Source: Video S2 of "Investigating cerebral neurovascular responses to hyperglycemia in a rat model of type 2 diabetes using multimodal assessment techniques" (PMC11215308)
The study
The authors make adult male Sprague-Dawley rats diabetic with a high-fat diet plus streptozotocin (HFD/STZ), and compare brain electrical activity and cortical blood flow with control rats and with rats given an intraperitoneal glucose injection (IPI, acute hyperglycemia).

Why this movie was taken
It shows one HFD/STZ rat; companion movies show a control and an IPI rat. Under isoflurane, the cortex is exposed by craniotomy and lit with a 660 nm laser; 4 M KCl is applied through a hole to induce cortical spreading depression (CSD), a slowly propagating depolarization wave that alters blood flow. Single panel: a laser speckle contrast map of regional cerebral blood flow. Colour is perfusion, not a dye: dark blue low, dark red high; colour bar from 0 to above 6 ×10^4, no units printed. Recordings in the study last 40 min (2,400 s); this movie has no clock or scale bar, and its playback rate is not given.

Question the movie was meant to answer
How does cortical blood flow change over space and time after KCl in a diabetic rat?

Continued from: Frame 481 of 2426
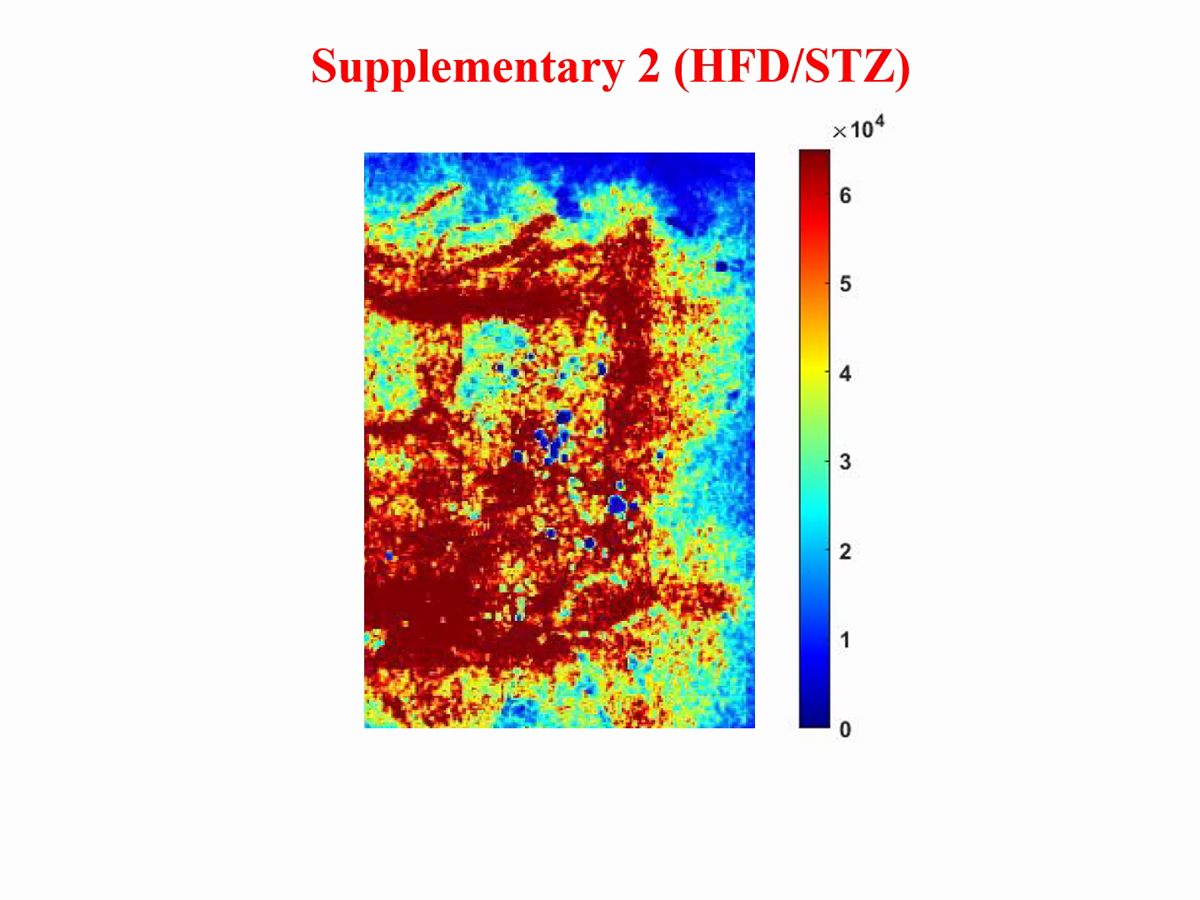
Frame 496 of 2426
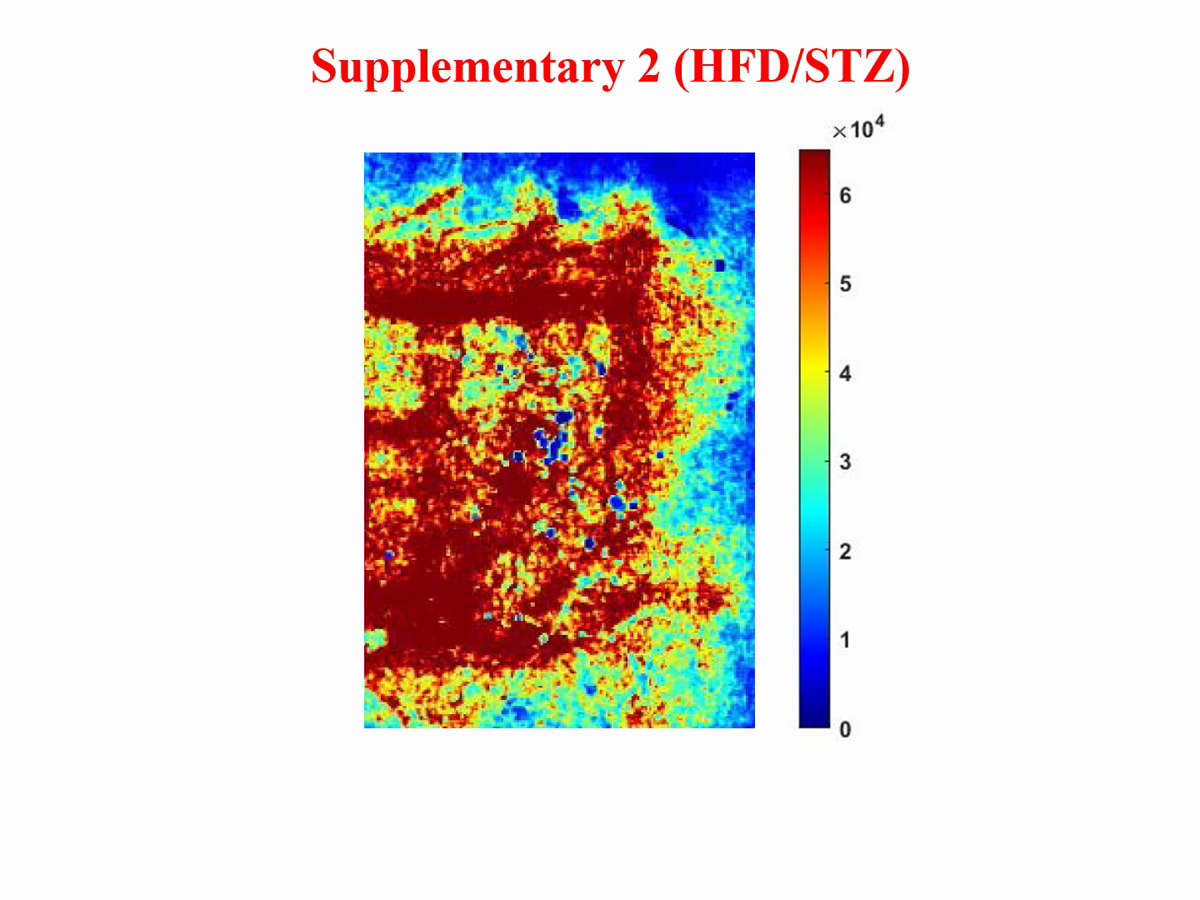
The hyperemia now reaches the top of the exposed cortex, so arterioles there are probably dilating as the presumed depolarization, or its vasodilators, spreads upward. Parenchyma around and above the upper trunk climbs, reading above 6 ×10^4 beside the trunk and about 3–4 further up, and blurs the trunk's edges; the upper lateral cortex beside the descending branch rises to about 4–6. The block-edged patch breaks up at about 4, so that tissue does respond, only later or less strongly.

Behind it, tissue below the lower trunks slips to roughly 3–4, still about twice its resting level, so this is recovery. The middle lateral margin stays near 2.3, about a third below its own starting level, so there either edge oligemia or covering fluid must be considered.

Near the outer lower branch, thin curved paths of about 3–4 stand out as the tissue around them brightens. They lie where fainter, fixed lines already ran at rest, and their own reading has risen with the hyperemia, so they are probably small slower-flowing vessels or strands of membrane on the surface, not arterioles that have just constricted.

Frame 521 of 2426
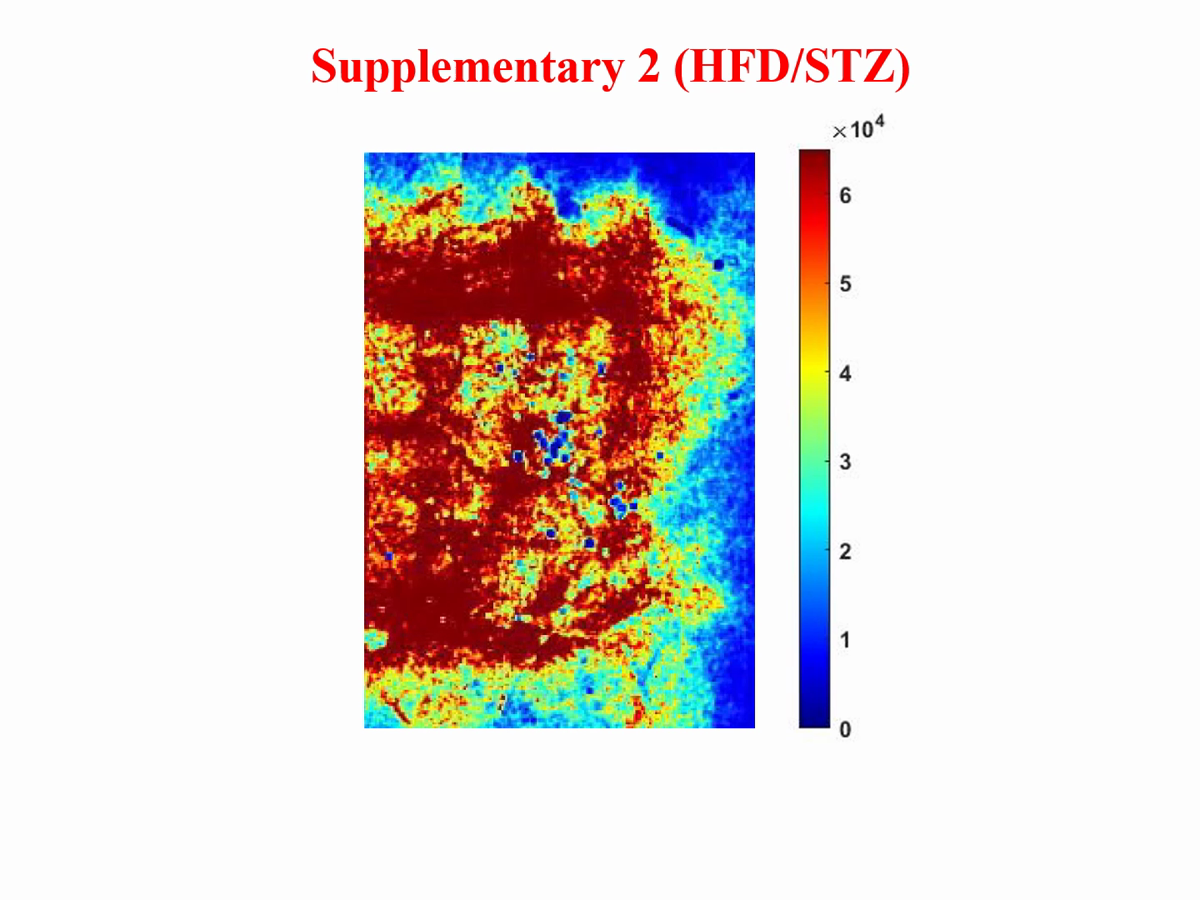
The hyperemia is now passing its peak in the lower and central cortex while it intensifies at the top, so arterioles there are probably still dilating as those behind regain tone. Parenchyma around the upper trunk fills in to mostly above 6 ×10^4, merging with the trunk, and raised flow extends slightly further upward. Between the central and lower trunks, by contrast, patches slip from above 6 to roughly 4–5, and tissue below the lower trunks falls to about 3.

The lateral end of the outer lower branch loses brightness and the descending branch's lower course becomes patchier, consistent with less blood draining from recovering tissue, though reduced supply would look similar.

The deficit along the lateral margin deepens in a second quick step and spreads downward: the middle margin reaches about 1.7, the stretch below it about 1.6 against 3 at rest, and the lowest corner about 1.0 against 1.3. In other rodent work, oligemia follows when arterioles constrict after the surge, so this could be its start where the response began. But the low zone has a smooth edge and grows inward from the window's border, across several vessels' territories, so drying or pooled fluid is at least as likely.

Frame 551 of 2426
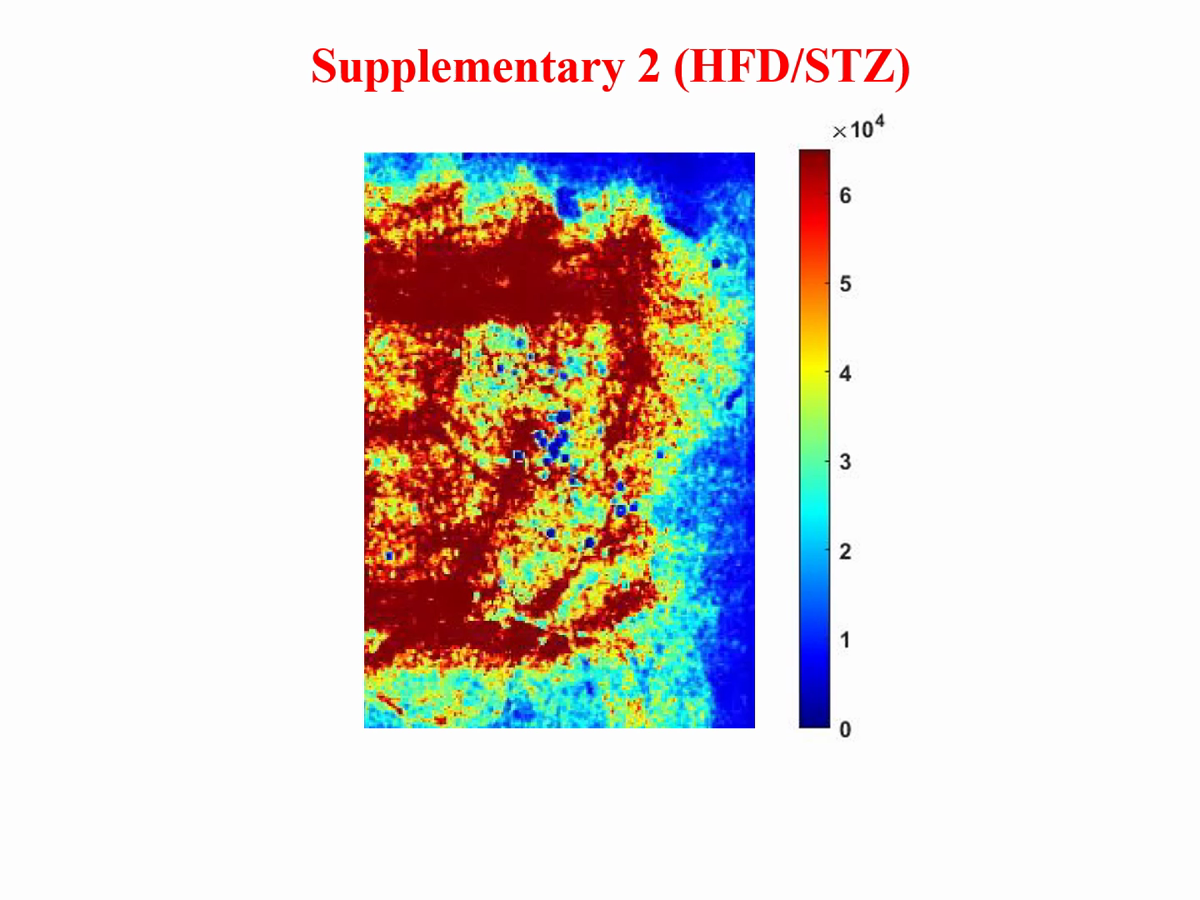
The hyperemia is now retreating across most of the exposed cortex, as arterioles in the lower and central tissue probably regain tone. Parenchyma beside the central trunk and between the lower branches slips to patches of about 3–5 ×10^4, so the oblique central trunk, the forked descending branch and the lower branches stand out again. Tissue below the lower trunks reads about 3, still well above rest.

Cortex around and above the upper trunk, recruited last, peaks only about now: the tissue above the trunk climbs from about 4.0 to 4.6, while flow beside the descending branch has begun to ease. The peak thus passes from below the lower trunks (about frame 451) through the centre (about 481–511) to the top (about 546), the same order as recruitment, which supports a travelling response.

The lateral margin is the exception to recovery. Its lower lobe falls from about 2.5 to 1.5, half its starting level, and the zone of low signal now has a straighter, sharper edge. Local oligemia and pooled fluid both remain possible.

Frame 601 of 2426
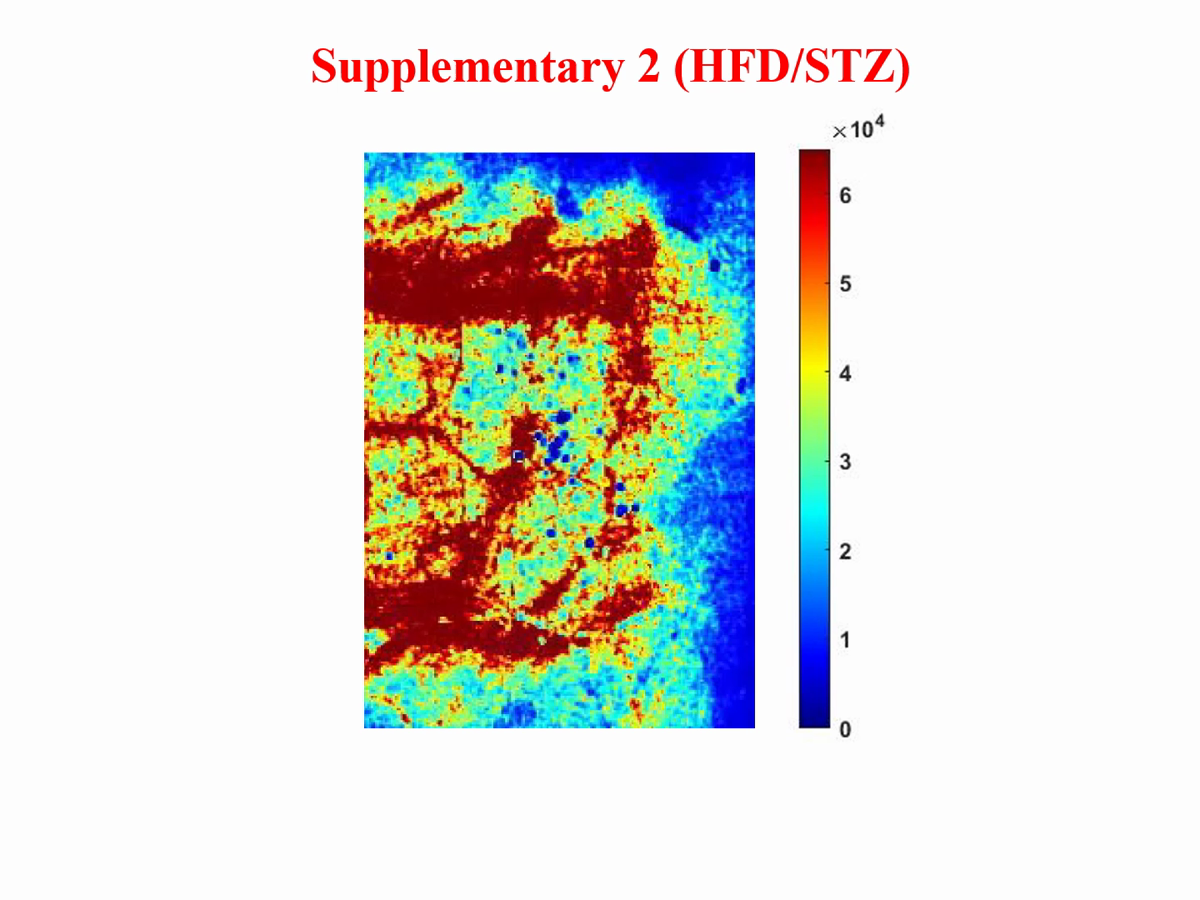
The hyperemia is now subsiding in the last-recruited cortex too, probably as arterioles regain tone and vasodilators clear. Tissue between the trunks drifts down to about 3–4.5 ×10^4, still above its resting 1.5–2.8. The saturated zone around the upper trunk narrows, freeing its edges and a slanting branch above it. The decline is gradual and widespread, without a sharp trailing front, so tone seems to return more diffusely than it was lost.

From about frame 576, the winding arteriole stands out again from its stem to the central trunk and along the near part of its far arc. It is not refilling now: its own reading has stayed high since its reopening and even eases slightly, while the surrounding tissue dims and unmasks it. It still reads above its resting level, so this arteriole, once constricted, is now probably more dilated than at the start. The descending branch's lower limb meets the arc, perhaps at a pial anastomosis, although crossing vessels would look the same.

The middle lateral margin, among the first tissue to respond, settles at about 1.3, well under half its starting level, with a sharp edge. Local oligemia would fit, but that crisp border also suits pooled fluid.

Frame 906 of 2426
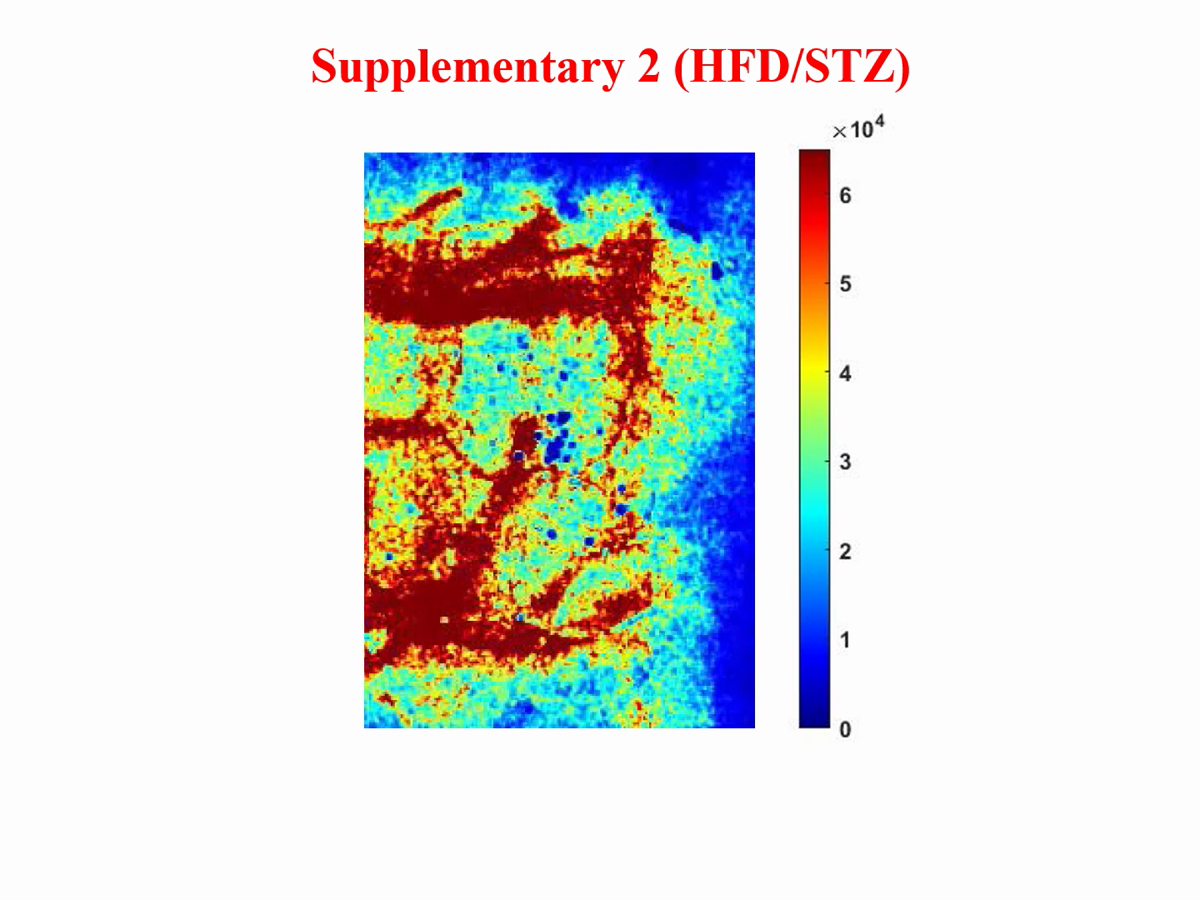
The diabetic cortex now declines only slowly, with no general oligemia over these roughly 300 frames. Most tissue between the trunks eases by about a tenth or less, to around 3–4.5 ×10^4, well above its resting 1.5–2.8, so arterioles have probably regained only part of their tone. In healthy rats, oligemia usually follows within minutes. Diabetes may alter that phase, but continuing KCl exposure, isoflurane or a shift in the optical baseline could also hold the signal up. The whole lateral margin, from its middle (about 1.1 against 3.2 at rest) to its lowest corner (0.8 against 1.3), stays low, still compatible with oligemia there or pooled fluid.

Within this tail, the winding arteriole narrows a third time. Its link to the central trunk fades from about frame 781, disappears near 796 and is back by 816–821, and the near part of the far arc dims with it, so the loss lasts only about 35 frames. Tissue around the arc and toward the lateral side dips by about 4–8%, as would be expected if the vessel feeds it. The descending branch keeps its flow, which argues against a general pressure drop. No surge follows by 906, so fading of this vessel alone is weaker evidence for spreading depolarization than I suggested at frame 406; spontaneous constriction, or a wave that stays outside the window, remains possible.

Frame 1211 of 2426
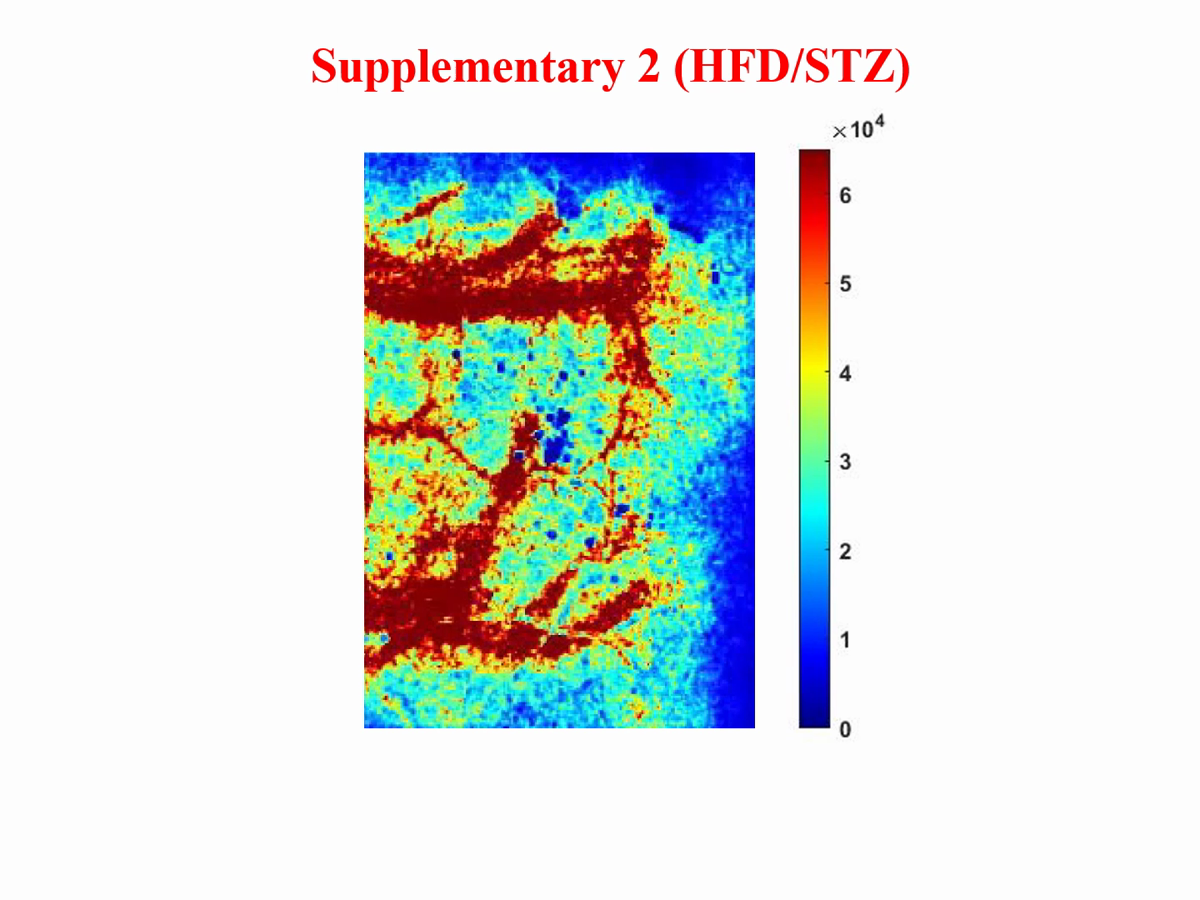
The diabetic cortex drifts slowly back toward resting flow, probably as arterioles regain tone they had only partly recovered. Parenchyma between the trunks and beside the descending branch eases to about 2.7–4.3 ×10^4 and tissue below the lower trunks to about 2.7, still roughly 1.5 times the starting level. The saturated halos around the trunks also narrow. A slow decline with no front suits gradual clearance of vasodilators, though drifting anesthesia, blood pressure or illumination could do the same. General oligemia is still absent.

The whole field also steps down and up together by about 5–7%, near frames 1016–1046 and 1116–1161, with each change complete within about ten frames. Because distant tissues move in step, with no lag from one region to another, a systemic cause such as arterial pressure or anesthesia, or a change in illumination, is likelier than a spreading wave. No second hyperemic wave appears.

The winding arteriole and the descending branch both stay open throughout, so the two vessels hold a steady tone relative to the tissue around them.

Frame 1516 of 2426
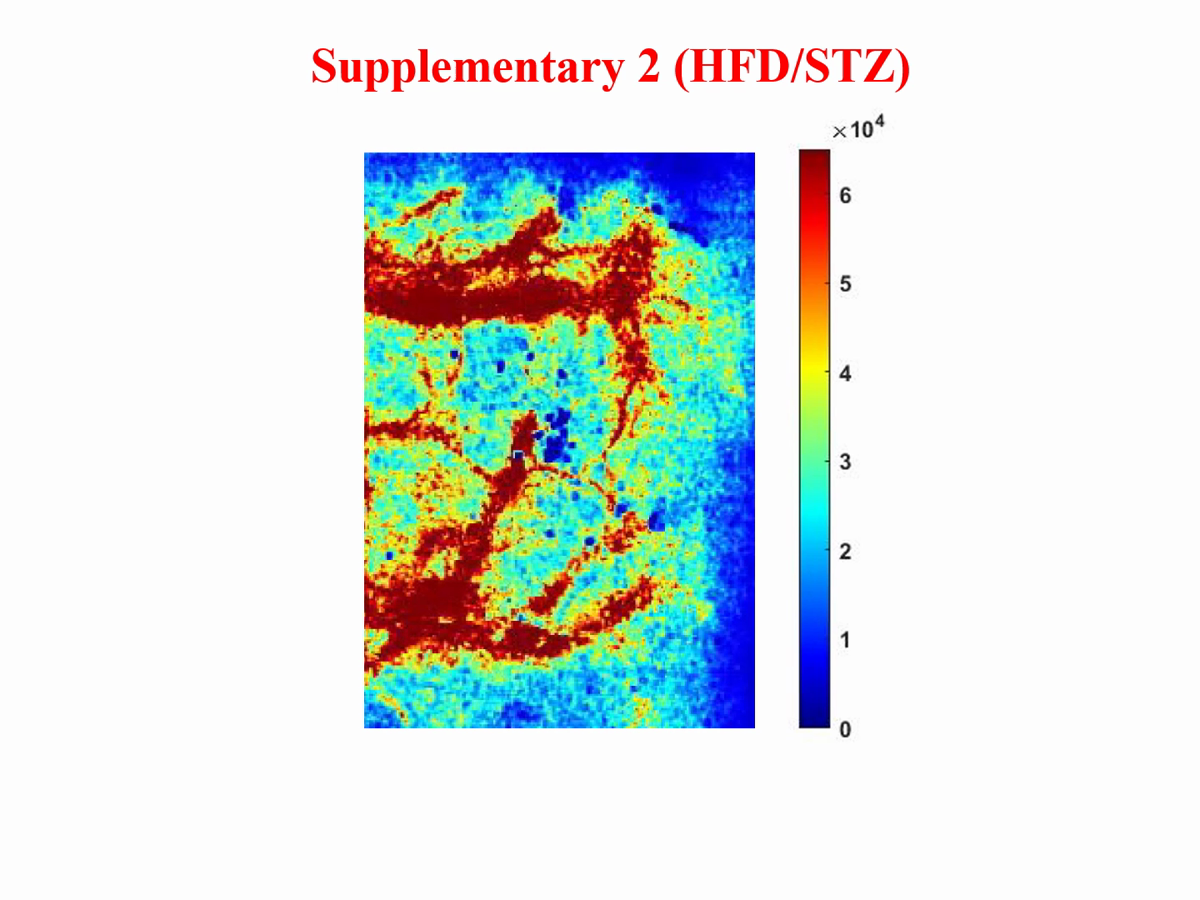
The diabetic cortex holds a nearly steady flow, with no second hyperemic wave and no general oligemia. Parenchyma between the trunks eases from about 2.7–4.3 to 2.4–3.9 ×10^4 early in the interval and then levels off, so the slow return of arteriolar tone has nearly stopped well above the starting level of 1.5–2.8. If KCl is still present, it evokes no resolved wave here; it may have diluted, or the tissue may be refractory, but the map cannot distinguish these.

The small pial vessels are steady too. The winding arteriole's link to the central trunk, its far arc and the descending branch's lower course look thinner or fuller from one frame to the next, but these differences do not persist into neighbouring frames, so they are speckle noise rather than changes in vessel tone. Nothing here resembles the earlier, sustained losses of the winding arteriole, each of which lasted tens of frames.

The middle lateral margin lightens slightly, to about 1.5, and its border softens. Slow recovery from a local oligemia or shifting fluid could both do this; it remains less than half its starting level.

